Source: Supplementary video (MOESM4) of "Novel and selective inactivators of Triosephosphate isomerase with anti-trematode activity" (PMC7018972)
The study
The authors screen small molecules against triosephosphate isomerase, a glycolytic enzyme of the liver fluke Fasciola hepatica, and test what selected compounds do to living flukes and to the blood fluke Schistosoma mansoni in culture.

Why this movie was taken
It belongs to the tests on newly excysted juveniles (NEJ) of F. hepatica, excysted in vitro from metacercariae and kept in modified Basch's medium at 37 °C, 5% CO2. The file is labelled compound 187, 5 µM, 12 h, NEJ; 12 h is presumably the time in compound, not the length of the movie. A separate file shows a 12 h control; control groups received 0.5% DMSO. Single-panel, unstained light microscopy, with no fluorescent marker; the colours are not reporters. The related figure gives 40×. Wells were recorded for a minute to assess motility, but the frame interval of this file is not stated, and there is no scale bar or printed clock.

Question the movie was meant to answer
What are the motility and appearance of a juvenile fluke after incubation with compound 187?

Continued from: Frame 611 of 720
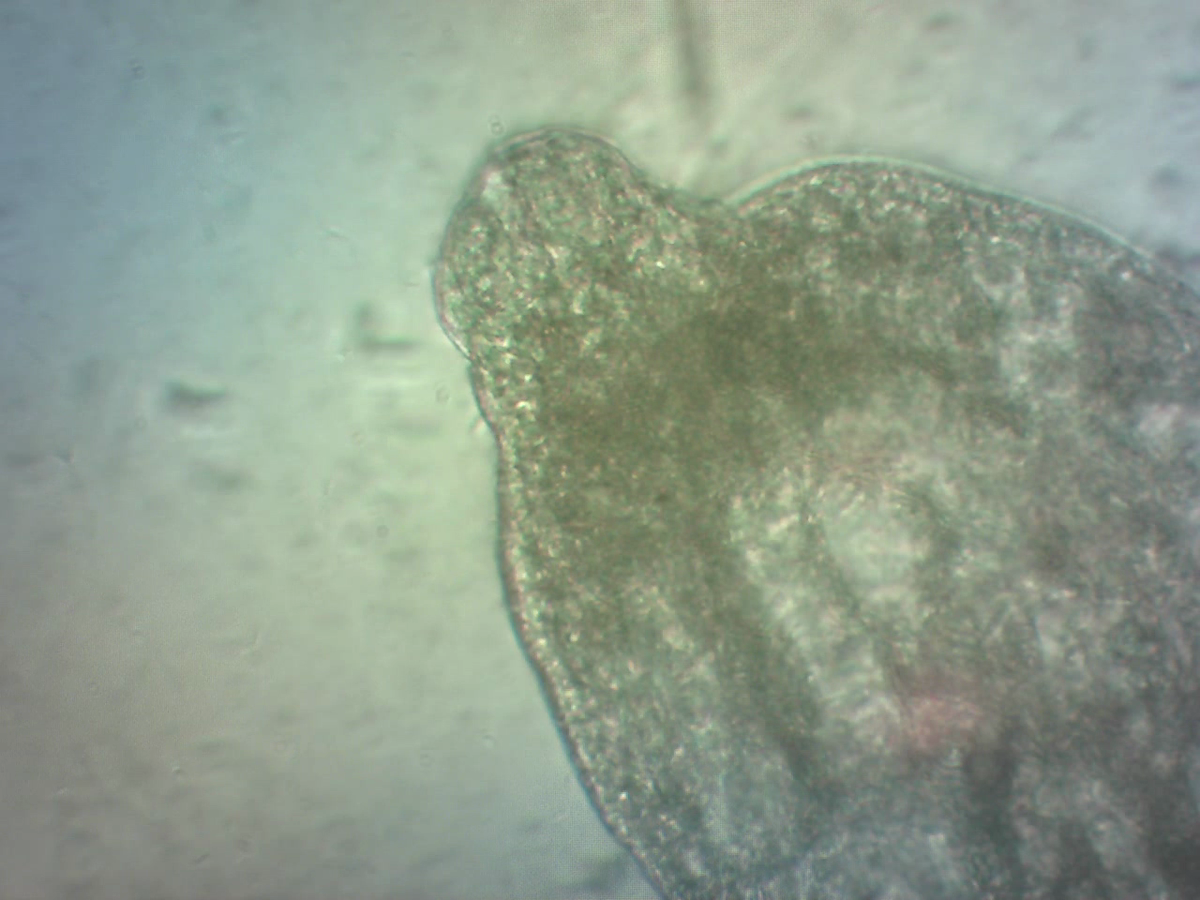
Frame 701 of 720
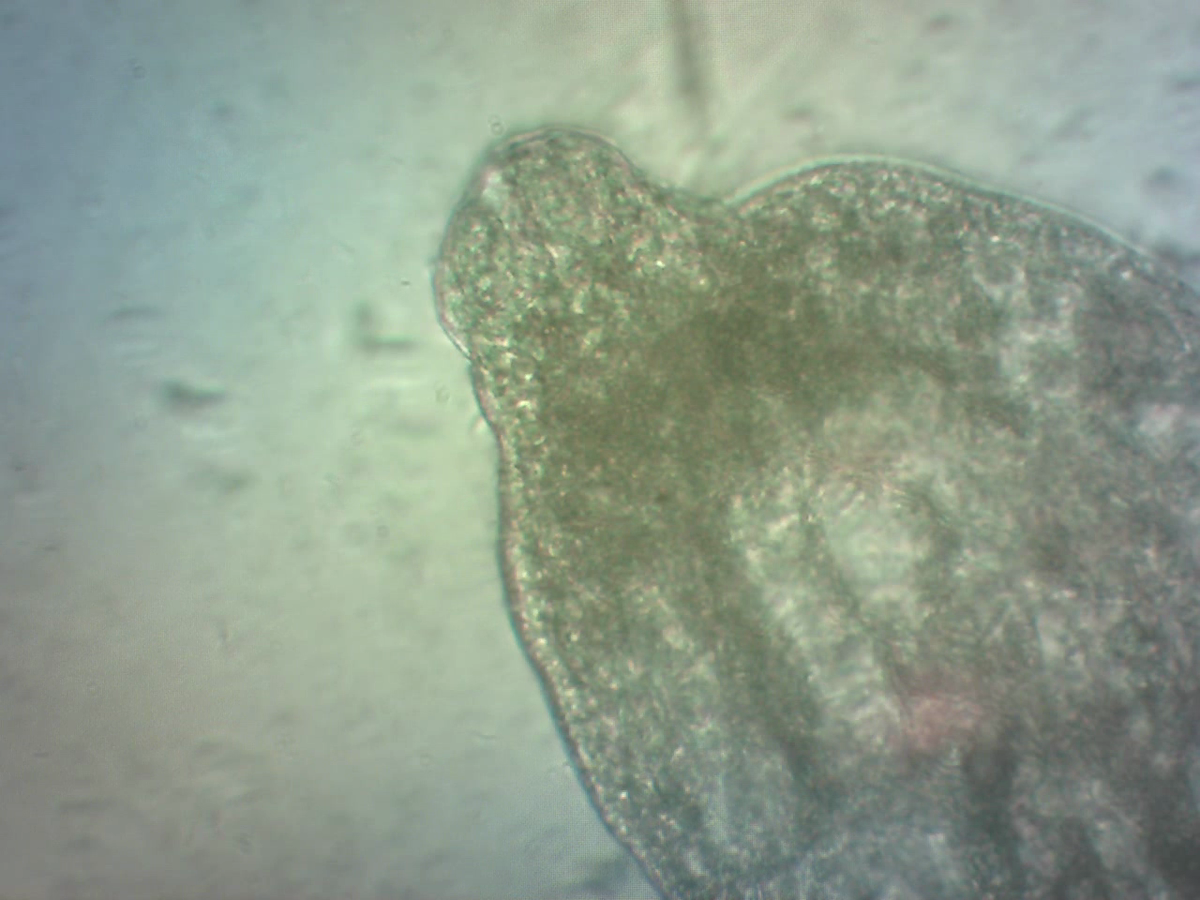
The fluke stays motionless through about 97% of the recording, with no extension of the presumed oral cone, change at the notch or squeeze of the paler sucker or gut region. The visible tegument is still continuous. Beyond the fluke, a blurred, elongated particle turns and shifts gradually while larger debris nearby stays put. This could be free tumbling or local flow, and without movement of the body edge there is no reason to attribute it to the fluke.

In other work, newly excysted juveniles burn glycogen largely through aerobic metabolism, and only later shift toward the fermentative metabolism of adults. Both routes begin with glycolysis, so a block at triosephosphate isomerase could starve muscle even with oxygen present, though amino acids might supply some energy. The movie cannot test that chain. It shows one juvenile with sustained loss of visible motility and a grossly intact surface, and does not establish death or its cause.

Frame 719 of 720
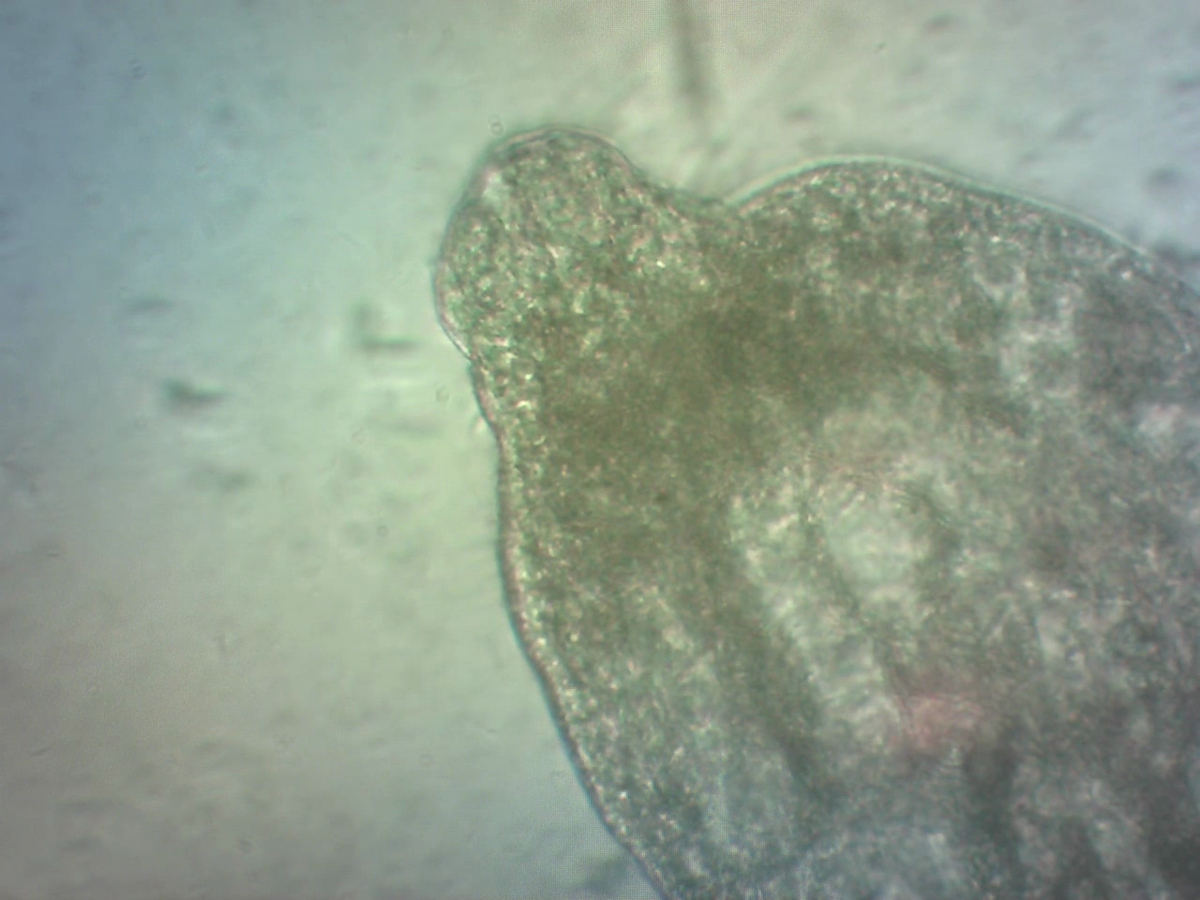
The fluke ends the recording with no stroke and no squeeze of its inner organs. The presumed oral cone, the notch and the paler sucker or gut region hold still to the last frame, while a few fine specks in the medium come and go. The flank opposite the notch keeps the slight inward and outward set it acquired, mostly in the first part of the recording, and has not recovered.

The tegument is continuous at the visible edge, with a tiny projection on the flank behind the oral cone and small round bodies just off the surface that do not drift away. They could be a spine or small bleb, shed vesicles, or stuck debris. Finer damage, such as lost spines or membrane pitting, would need electron microscopy.

The movie answers its question for the visible part of one juvenile: it has no working motility and is grossly intact after presumably 12 h in compound 187, whereas the 12 h control juvenile extends and retracts repeatedly. Whether the difference reflects blocked glycolysis, another toxic effect or death needs more animals, a viability test and metabolite measurements.

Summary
A juvenile liver fluke moves by contracting body-wall muscle against a packed parenchyma, while its suckers provide grip. Contraction and ion pumping in the living tegument need ATP. Glycolysis contributes to that supply, and triosephosphate isomerase keeps both halves of each split sugar available to the pathway.

After what is presumably 12 h in compound 187, this fluke makes no recognisable stroke from frame 1 to frame 719 of 720, about one minute if the file spans the whole motility test. The presumed oral cone stays extended to the same degree at frames 1, 181, 431, 611 and 719. The notch and the paler sucker or gut region also hold their places. The one change in the animal is a slow creep of the flank opposite the notch: the wall draws in just behind the cone and bulges out about one cone's width farther back, each by about 2% of the cone's width. The bulge forms mostly between frames 60 and 180 and levels off by about frame 271; the indentation grows more gradually. Neither reverses. The visible tegument remains continuous, with no gross swelling or collapse during the recording. Fine particles in the medium keep changing position, so the recording is running. By contrast, the 12 h control juvenile repeatedly extends and retracts its front end by about a body width. Motility is absent here while the gross surface persists; the cause is not visible.

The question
The juvenile makes no stroke in the visible part of its body and keeps a continuous tegument, a dense granular interior and a notched shape. Frames 1, 181, 431, 611 and 719 show this best, because the cone, notch and internal landmarks match while particles outside differ. For this animal, the movie answers the question about motility clearly and the one about appearance partly, since the rest of the body and fine surface damage are out of view, and swelling before the recording cannot be judged. The control makes normal resting behaviour or culture alone a less likely explanation. The movie does not show when movement stopped, whether the fluke is dead, or whether compound 187 acted through triosephosphate isomerase. Attributing the stillness to the compound requires more animals per group.

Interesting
First, the fluke holds its notched shape throughout, yet one flank creeps. The held shape could be rigor after ATP loss, sustained contraction in living muscle, or passive form. The creep could be slack tissue settling, weak residual tone, or local fluid entry, since the surface at the bulge moves out more than the tissue just beneath it. In other work, several compounds, including niclosamide, made newly excysted juveniles swell; the authors propose that falling ATP disabled the tegument's ion pumps and let water in (PMC13722327). I am confident of the creep but not of its cause. ATP assays, a touch stimulus, a muscle relaxant, washout and body-width measurements over 12 h could separate these.

Second, small round bodies sit close to the tegument near the oral cone and flank, and a tiny projection stands on the flank. They could be shed vesicles, a small bleb or spine, or attached debris. Confidence in a biological origin is low. Scanning electron microscopy, membrane dyes and vesicle counts against DMSO controls would test it.

Third, fine particles keep changing position although the fluke makes no stroke, and the control's medium looks much clearer. Brownian motion or slow flow is likely; the particles could be precipitated compound, material shed by the fluke, or bacteria, which could themselves stress it. I am confident that particles move, but unsure what they are. Tracking them at a known frame rate, DNA staining, plating the medium and imaging compound in medium without flukes would help decide.

